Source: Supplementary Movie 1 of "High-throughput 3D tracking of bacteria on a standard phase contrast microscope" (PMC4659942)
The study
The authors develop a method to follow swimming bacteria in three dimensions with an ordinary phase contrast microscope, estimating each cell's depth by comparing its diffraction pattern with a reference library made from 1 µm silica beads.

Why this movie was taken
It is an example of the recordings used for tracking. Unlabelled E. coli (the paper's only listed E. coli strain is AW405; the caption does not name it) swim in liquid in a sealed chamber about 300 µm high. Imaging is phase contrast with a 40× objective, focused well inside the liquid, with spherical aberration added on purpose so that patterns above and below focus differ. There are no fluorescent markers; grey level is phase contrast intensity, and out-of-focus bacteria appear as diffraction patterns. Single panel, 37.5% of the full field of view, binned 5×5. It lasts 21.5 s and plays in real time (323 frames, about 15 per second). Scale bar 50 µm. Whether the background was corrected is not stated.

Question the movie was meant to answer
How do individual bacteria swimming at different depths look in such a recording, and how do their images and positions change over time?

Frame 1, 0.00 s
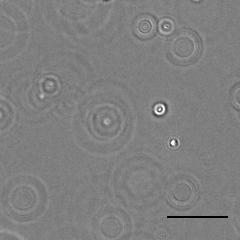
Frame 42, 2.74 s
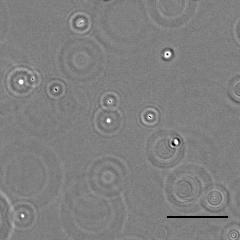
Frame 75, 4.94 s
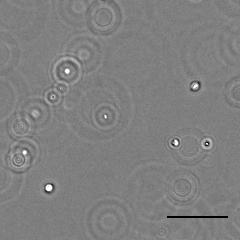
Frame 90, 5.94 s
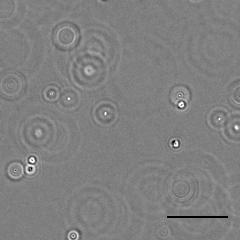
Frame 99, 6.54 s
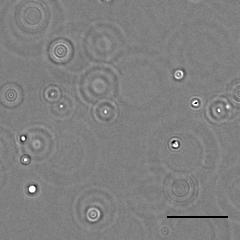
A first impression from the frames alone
A cell appears held in place in open liquid while its image keeps changing. Frames: this cell stays near focus and within a few µm for 21.5 s while swimmers cross its image. Its appearance moves slowly between half bright and half dark, mostly dark (about 8.9-10.4 s), crescent (about 11-12.7 s), fully bright (about 12.9-15 s) and dark-rimmed again. The earlier notes measured a mean squared displacement levelling off near 2 µm², against 21 µm² in 10 s for a freely diffusing non-swimmer. Established: a free 2 µm rod should wander much further. Inference: its position is restrained but its orientation or fine depth is not, as if tethered to invisible material (polymer, shed filaments, debris) that itself barely moves. Focus is described as well inside the liquid, so a wall tether is not obvious.

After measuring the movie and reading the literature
Still cell's changing face comes from background division
One nearly motionless bacterium in mid-liquid seems to change its appearance mainly because the background correction prints a fixed negative of it, so tiny shifts against that negative look like half-bright, crescent, dark or bright faces.

The first reader saw a non-swimming cell that stays in place in open liquid while its image passes through half-bright, dark, crescent and bright states, and suggested a tether. This is one cell in one movie. The states are there; their main cause is not biological.

The Methods divide every image by the pixel-wise median of its file of 193 images. A cell that barely moves becomes part of that median, so the movie shows it on top of its own fixed negative. A sudden change is then expected where one file gives way to the next. At frame 193/194, my first guess, there is none. At 131/132 the cell goes from half-bright to dark-with-rim in a single frame, a second near-static object at the top edge flips too, and background noise correlation halves. Five other patches, which wander or are out of focus or faint, show no clear jump. One 193-frame file starting there would end just past the last frame.

One unchanging cell image, shifted by less than a pixel rms against two static backgrounds, explains 58% of pixel variance; a slow ring-symmetric mode, best read as depth drift, takes it to 85.5%; changing appearance without shifts explains 31%. With that mode, a boundary at 131 fits best of seven tried; the rigid model alone slightly prefers 160. The strongest test was not built into the fit: the fitted background after the switch matches the temporal median of the recovered cell image over those same frames (r=0.991, slope 1.00; 0.840 for the wrong frames). The earlier file, only partly in the movie, matches less well (0.829).

Freed of the ghost, the path covers 2.1 by 2.4 µm. Mean squared displacement is linear to about 1 s (D about 0.07-0.09 µm²/s) and reaches 1.1 µm² at 10 s, half the earlier figure. Two of two synthetic slow walks were recovered; one fast walk was not. Free diffusion at 0.3 µm²/s, about that of a bare rod (established knowledge), is very unlikely (P 0.001), but slow free diffusion is not excluded (P 0.08-0.13); a restoring-rate test gives p=0.045. One track cannot separate a bulky immotile cell from a weakly held one, and no tether was seen or tested for.

A wall is unlikely: focus is 133 µm inside and the tracked swimmer crosses well above and below it. Shared drift is unlikely. The paper reports the correction and immotile cells, not the ghost. The lesson is modest: near-static cells in median-divided movies must not be read by their shading. The raw unbinned files would settle the question of restraint.

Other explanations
Tether to invisible material with free orientation: for - MSD bends after 2 s, restoring-rate p=0.045 (1 of 1 cell); against - MSD alone does not exclude slow free diffusion (P 0.08-0.13), several tests were tried so p=0.045 is weak, and no turning is needed. Some restraint of this kind about 35%.
Freely diffusing bare 2 µm rod (D about 0.3): against - P about 0.001; caveat - the fit was validated only for slow walks. Under 3%.
Genuine change of the cell's own image without a ghost: against - 31% vs 85.5% of variance, and the one-frame flip shared with another object. Under 3% as the main cause.
Cell on a chamber wall: against - focus stated as 133 µm inside a 300 µm chamber, and Fig. 2d's swimmer spans z about -100 to +65 µm; the depth of this cell was not measured against a library. About 5%.
Dust on an optical surface: against - diffusive motion to 1 s, slow defocus, steps not consistently correlated with the top object (|r| up to 0.29 in the first block, up to 0.07 in the second). About 3%.
Steady rotation by a tethered motor: not needed, but fast rotation would alias at 15 frames/s; about 3%.
Stage drift: against - other slow objects move independently.

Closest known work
PMC4659942 (opened): same movie and the correction that makes the ghost; does not describe the ghost. PMC5491521 (opened at keywords): MSD of bacteria tethered to glass is first diffusive, then levels off within about 10 s; similar curve, but on a surface and at tens of nm. PMC8175578 (opened at keywords): later 3D chemotaxis assay with high-throughput 3D tracking; discards non-motile tracks, nothing on ghosts. PMC9334364 (opened at keywords): holographic tracking, background removal by differencing in cited work; nothing on near-static cells. PMC7472150 (abstract opening only): ghosts in background-model video detection, a known general class. Left as new: only the identification of this ghost in this movie.

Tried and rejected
File boundary at 193/194, which would have explained the bright phase from 12.9 s: no jump. Whole-field long-lag noise change point: peaked near frame 219, not informative. Residual median of frames 1-193 or 131-323 is not flat at the cell; binning and clipping may explain this, untested. Single-start synthetic control failed; with several starts and lowest loss it worked for D=0.08, not for D=0.3. Centroid tracks of A and B were corrupted by swimmers and not used. First boundary scan stopped on a coding error and was rerun. No literature value for flagellated immotile E. coli diffusion was found.

